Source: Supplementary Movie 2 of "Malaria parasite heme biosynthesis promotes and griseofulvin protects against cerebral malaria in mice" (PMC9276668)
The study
The authors ask what the malaria parasite's own heme synthesis does during the blood stages, when the parasite can also obtain heme from host hemoglobin. They use the rodent parasite Plasmodium berghei ANKA in mice and compare wild type with knockouts of the first (ALAS) or last (FC) enzyme of the heme pathway. Hemozoin is the crystalline pigment formed from heme in the parasite's food vacuole.

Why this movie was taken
It is one of three matching live recordings of hemozoin in parasitized red blood cells: wild type (Movie 1), ALAS knockout (this one) and FC knockout (Movie 3). Single panel, grey transmitted light, 100x objective, no fluorescent marker described; the look suggests DIC, but the mode is not stated for the movies. Acquired at 15 frames per second; playback speed after editing is not stated. No clock or scale bar. A white arrow in the first frame points to one cell; it is not explained, but presumably marks the parasitized cell.

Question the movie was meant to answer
How much hemozoin is visible in a live red blood cell carrying an ALAS-knockout parasite, and how does it behave over time?

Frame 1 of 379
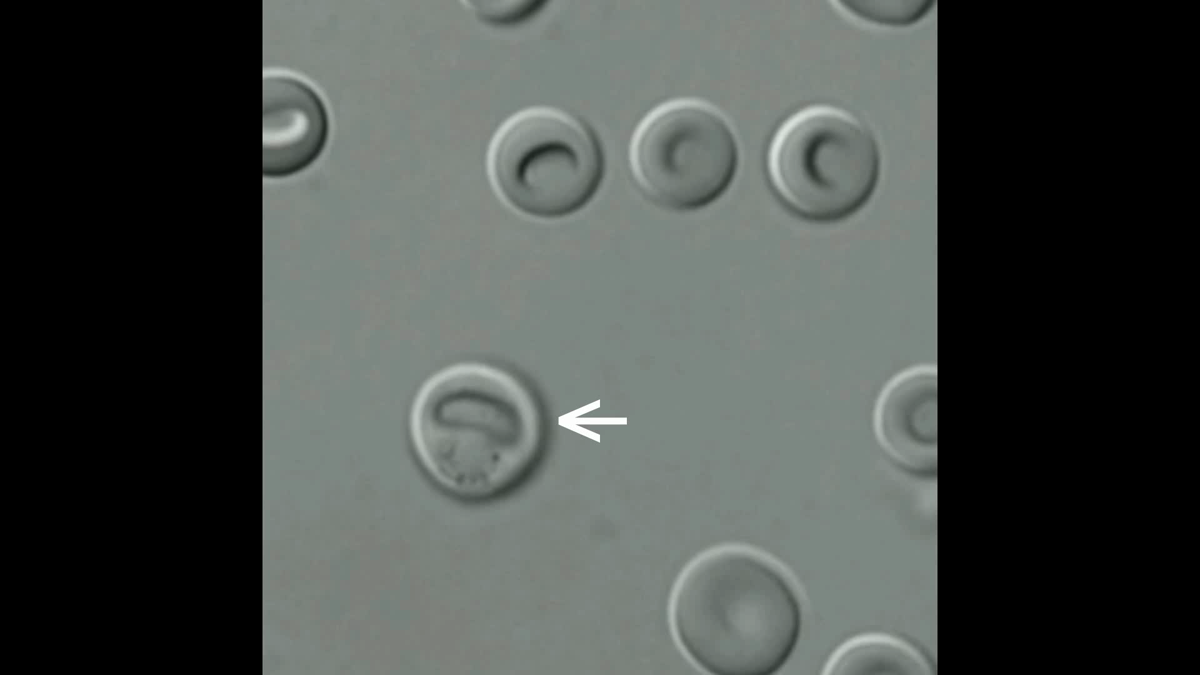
The parasite in the arrowed red cell feeds on its host: it takes up hemoglobin, digests the globin in acidic compartments and crystallizes the released heme, which is toxic when free, into hemozoin. Plasmodium can also build heme itself, starting when mitochondrial ALAS joins glycine to succinyl-CoA. This parasite lacks ALAS, so the movie probes how much pigment forms without that first step. Because hemoglobin supplies heme directly, some pigment should still be possible.

The parasite already holds a little hemozoin: about half a dozen or more small dark grains lie scattered, mostly along the margin of a granular area filling roughly half the cell, and the neighbouring red cells have no such grains. In other work, P. berghei often keeps pigment in several small digestive vesicles during growth, which would fit this scatter, and I read the area as the parasite, probably a trophozoite. The smooth, curved zone beside it may be the host's dimple pushed aside or a parasite compartment; this frame cannot decide. The host is larger than most neighbours, which keep a central dimple, so it may be a reticulocyte, the cell P. berghei prefers. Whether this pigment load is reduced needs the wild-type movie, and whether the grains move needs later frames.

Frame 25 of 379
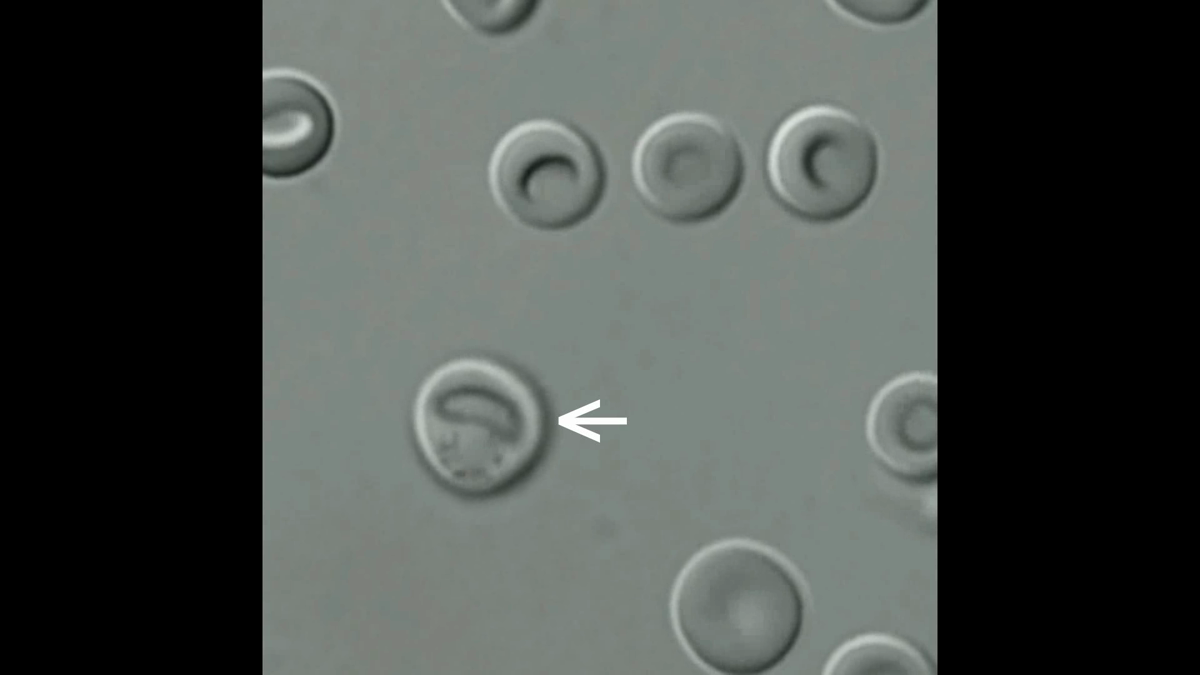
The parasite keeps its hemozoin in the same scattered places, around the margin of the granular area, with no grain crossing it or joining another into one mass. Individual grains do change slightly: the compact one on the side nearest the arrow looks fainter and less distinct, and those at the far edge are spaced a little differently. Small jiggling within vesicles could do this, but so could a slight tilt or focus change, so I would not yet call it crystal motion. In other work, P. falciparum crystals twirl in one large food vacuole, whereas P. berghei uses small digestive vesicles that fuse only at the end of growth (PMC7368307); the lasting scatter here fits pigment held in several small compartments.

At the recorded rate this is about one second, because the file repeats images and holds only three different ones in every five frames. That is far too short for hemoglobin digestion to add visible pigment. The host keeps its outline and smooth curved zone, while the red cells shift by different amounts and in different directions, consistent with passive drift in the medium.

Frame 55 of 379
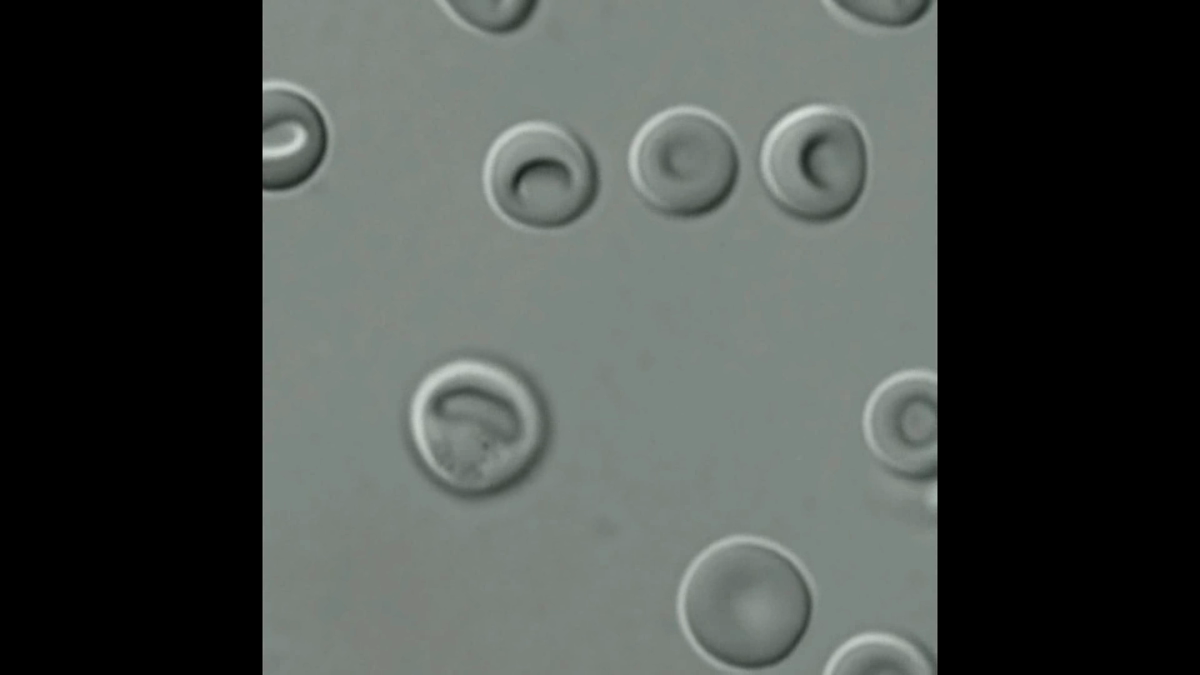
The parasite's hemozoin grains now seem to move individually, over short distances and within their own neighbourhoods. The grain on the arrow side darkens, fades, then ends as a crisp dot near the smooth curved zone, while the grains at the far edge have become blurred. A simple focus shift should affect grains at the same depth alike, so this strengthens the case for small crystals jiggling or turning inside separate vesicles. The host's rim has also thickened, however, and the curved zone's lower border has faded to less than half its contrast, so tilt or defocus probably contributes.

The fading is not pigment loss: hemozoin is very insoluble and would not dissolve within about 1.2 seconds. The grains still do not gather into one mass, and the curved zone keeps its overall shape and place. Nearby uninfected cells tilt passively, showing their dimples from new angles, yet reveal no such grains.

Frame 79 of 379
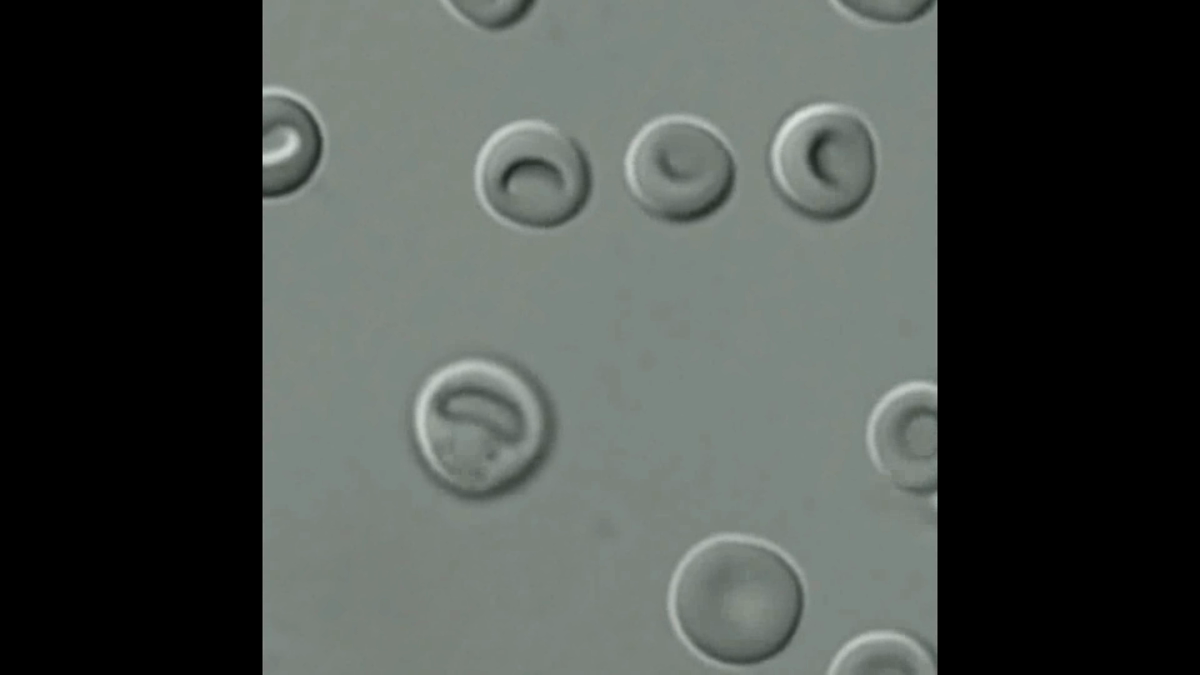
The ALAS-knockout parasite still holds its hemozoin as separate small grains around the granular area, and none travels across it or joins a larger mass. The grain beside the curved zone changes from a crisp dot to a broader, softer spot, while those at the far edge sharpen briefly and then blur. These uneven changes fit crystals jiggling within small, separate vesicles. However, the curved zone becomes more clearly outlined as several grains soften, so a small change in tilt or focus probably contributes, and this interval adds only weak support for independent motion.

The curved zone now has a nearly continuous border, without growing or pinching. Nearby uninfected cells have slot- or crescent-shaped dimples, and one deepens into a crescent as its cell becomes more oval, probably by tilting. That makes a displaced host dimple somewhat more plausible, but does not exclude a parasite compartment. These red cells drift in different directions and still reveal no pigment.

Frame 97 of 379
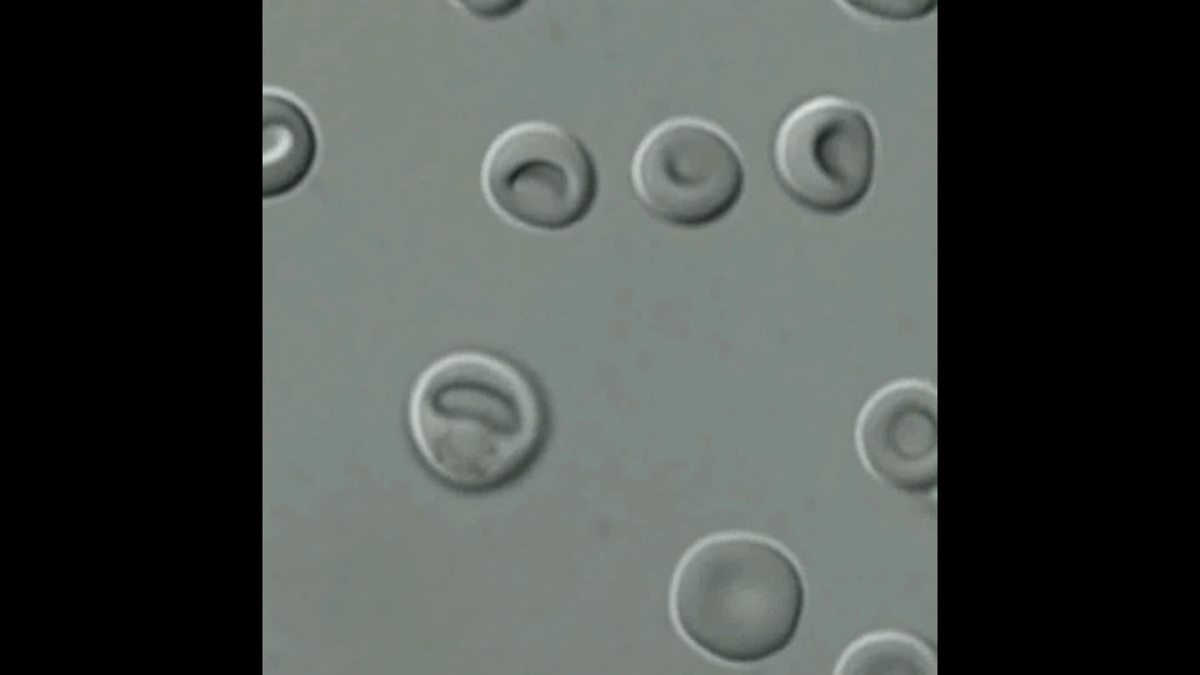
The ALAS-knockout parasite's hemozoin stays dispersed as fine grains around the granular area. The prominent grain beside the curved zone has faded to a weak speck, and the others are mostly softer too, though some grains along the far margin look darker for a moment partway through. Most grains soften together while the curved zone's border becomes a crisp, closed outline, yet the rims of the uninfected cells hardly change. A slight tilt of this host therefore explains more of the change than a shared focus shift would, and local crystal movement may add to it. The apparent drop in pigment is not a real loss over about 0.7 seconds.

The curved zone moves with its host and keeps its bean shape, so it is a stable feature of this cell, but that fits a displaced dimple or a parasite compartment equally well. The infected cell drifts opposite to the row of three uninfected cells, where one crescent-dimpled cell looks narrower, probably from further tilting.

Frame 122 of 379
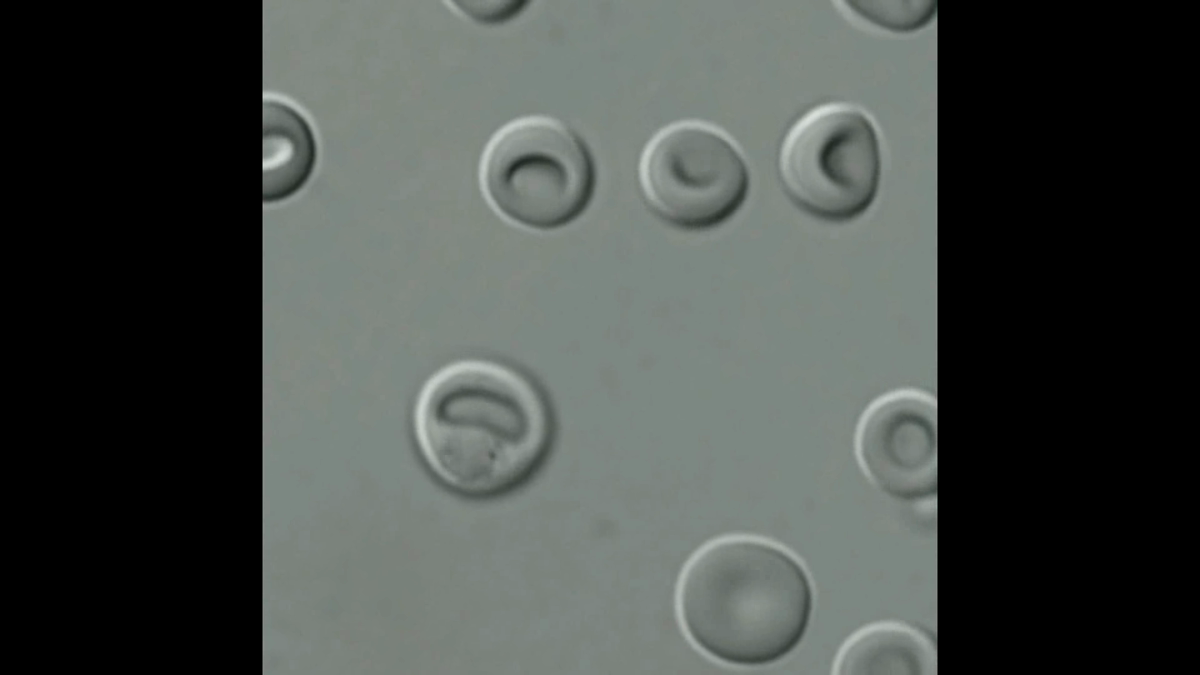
The hemozoin grain beside the curved zone, a weak speck at the start, returns as a compact dark dot about midway and stays sharp to the end, with a fainter speck close by. If it is the same grain, its recovery within about half a second shows that the earlier fading was not pigment loss, and this is far too fast for new crystal growth. Once dark, the dot shifts inward by about 8% of the host's width over half a second, and the curved zone does not shift with it. The parasite's other grains stay mostly soft when the dot first appears. That uneven response favours a crystal moving inside its own small vesicle over a whole-cell focus shift, although tilt may still contribute, since the zone's lower border is weaker by the end.

The ALAS-knockout parasite's pigment remains scattered around the granular area, without the vigorous tumbling of a large crystal cluster. The uninfected cell nearest the infected one in the row of three shows a rounder, deeper-looking dimple, probably because it is still tilting.

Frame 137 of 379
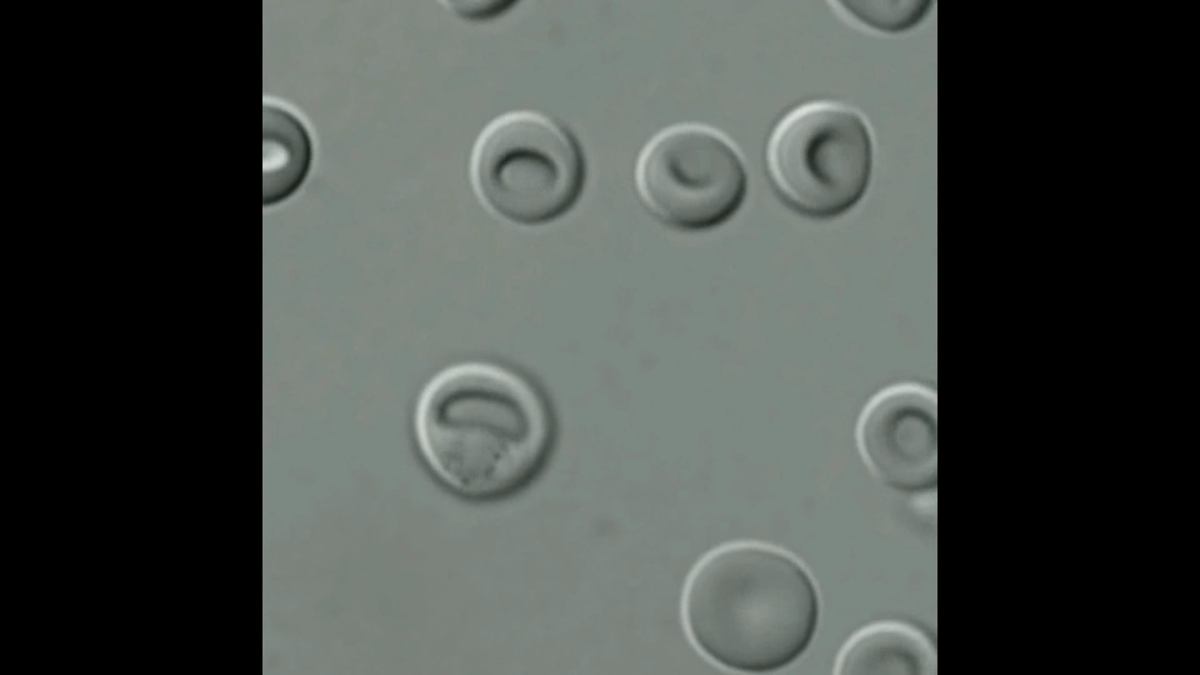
The ALAS-knockout parasite now shows its hemozoin as a set of fine, separate grains, roughly six to nine, strung along both sides and the far edge of the granular area. The dominant dot beside the curved zone has become part of a short chain of smaller specks, and the far-edge grains have sharpened over the last few frames. About 0.6 seconds is far too short for new crystals to form, so these grains were probably present but out of focus or turned unfavourably. A count from any one frame therefore underestimates the pigment, although each grain remains tiny.

The curved zone's lower border stays about as clear as before while the grains change, so this interval gives little sign of a tilt or focus shift of the whole cell and modestly favours local crystal motion.

The uninfected cell at the far end of the row looks rounder, consistent with passive tilting, and still shows no pigment.

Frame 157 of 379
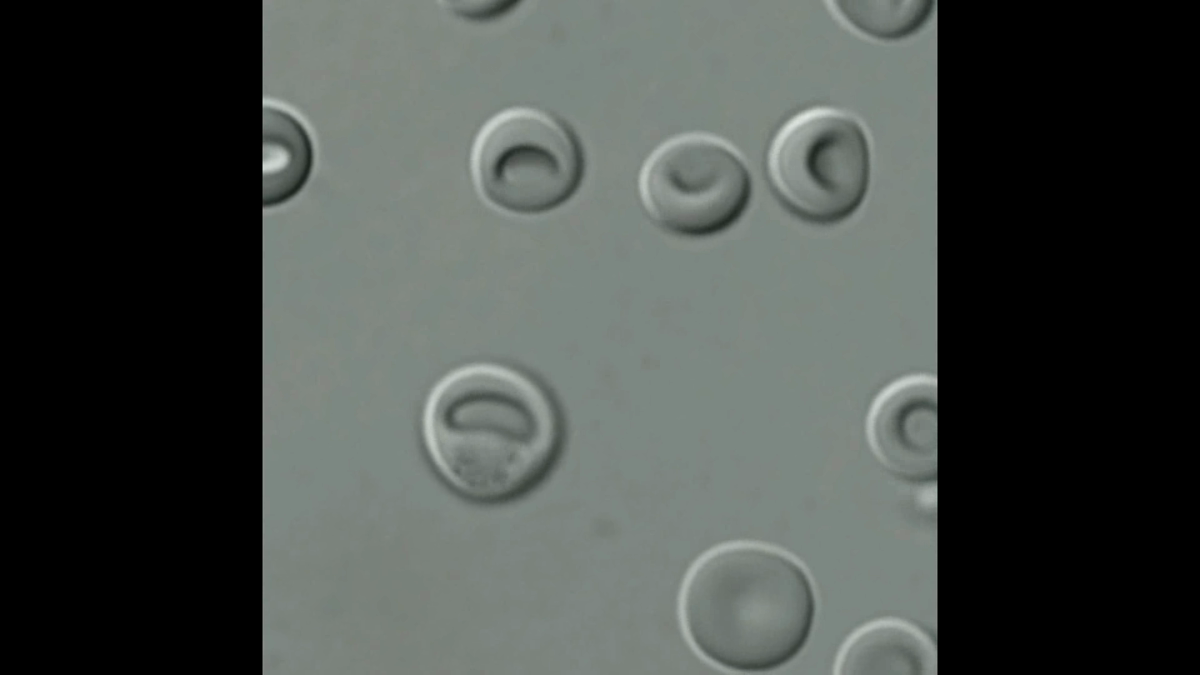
The ALAS-knockout parasite's hemozoin grains now appear across the granular area, not only at its margin. The dark specks near the curved zone fade early, then softer grains show up in the interior and toward the far edge over the second half of this roughly 0.8-second interval. My earlier description of mainly marginal pigment was therefore too narrow. New crystals could not form this fast, so existing grains have probably moved or turned into view, or lie at a depth that has come into focus.

The curved zone stays sharply outlined and bean-shaped while the grain pattern changes, which modestly favours local crystal motion in small vesicles, although a slight tilt could bring deeper grains into view. The pigment still neither gathers into one mass nor circulates as in a large vacuole.

Two uninfected cells in the row look flatter, and the dimple of the one nearest the infected cell opens into an arch, consistent with continued passive tilting.

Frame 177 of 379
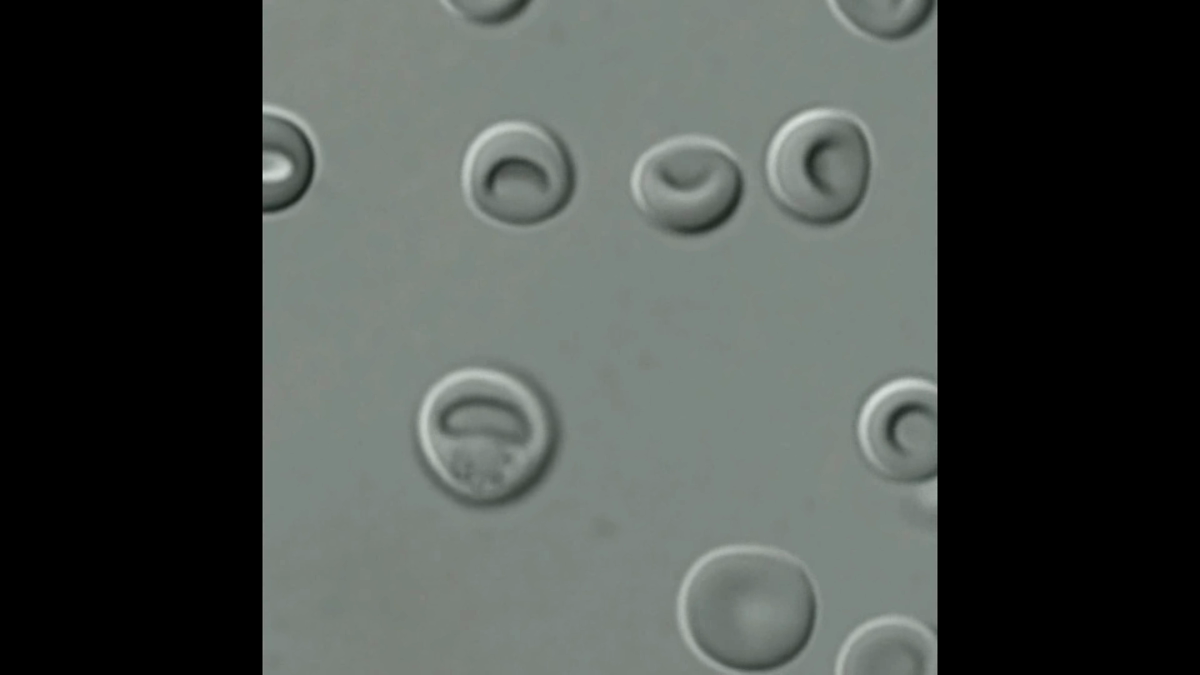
The ALAS-knockout parasite's hemozoin grains again lie mostly along the flanks of the granular area: a loose cluster on one side, a few specks on the other, and a smoother patch between them where softer grains showed at the start. Around the middle of this roughly 0.8-second interval, a dark dot stands out on the flank near one end of the curved zone and far-edge grains are distinct, but both soften by the end. The interior grains were therefore a passing view, and pigment position is better judged over many frames than from one. Crystals shifting within small vesicles, or grains at different depths passing through focus, could both explain this, and the curved zone's slightly softer lower border means focus cannot be excluded.

No grain visibly crosses the parasite. The curved zone keeps its shape and position within the host, while the middle uninfected cell of the row becomes more oval with a deeper-looking dimple, probably by passive tilting.

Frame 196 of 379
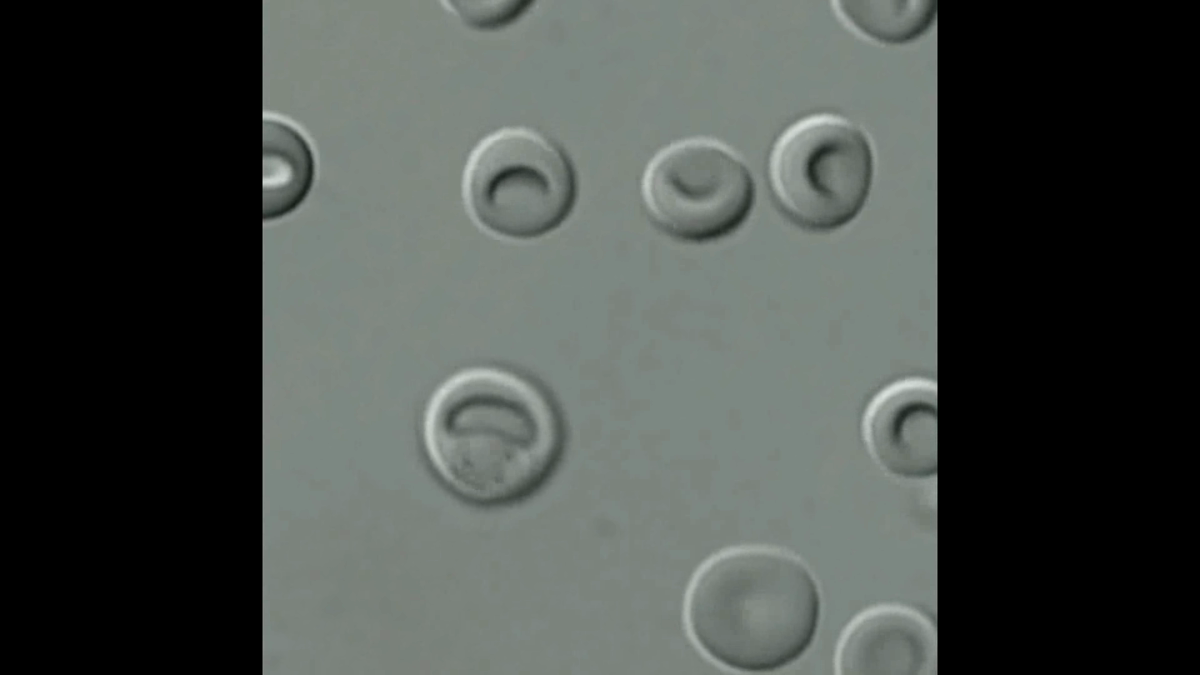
The ALAS-knockout parasite keeps its hemozoin as fine, separate grains, and their contrast drops over this interval of roughly 0.8 seconds. The coarse cluster on one flank thins to a few small specks next to the curved zone, a speck remains on the opposite flank, and faint grains persist toward the far edge. Crystals turning or moving slightly in depth within small vesicles could do this, as could a small tilt of the host. Dissolution or export is implausible on this timescale, and no grain is seen leaving the parasite.

The curved zone looks slightly more arched, with one end dipping, but keeps its closed border. This favours a modest tilt of the host and does not settle whether the zone is a displaced dimple or a parasite compartment. The middle uninfected cell drifts closer to its neighbour at the end of the row, mostly late in the interval, consistent with passive motion in the medium.

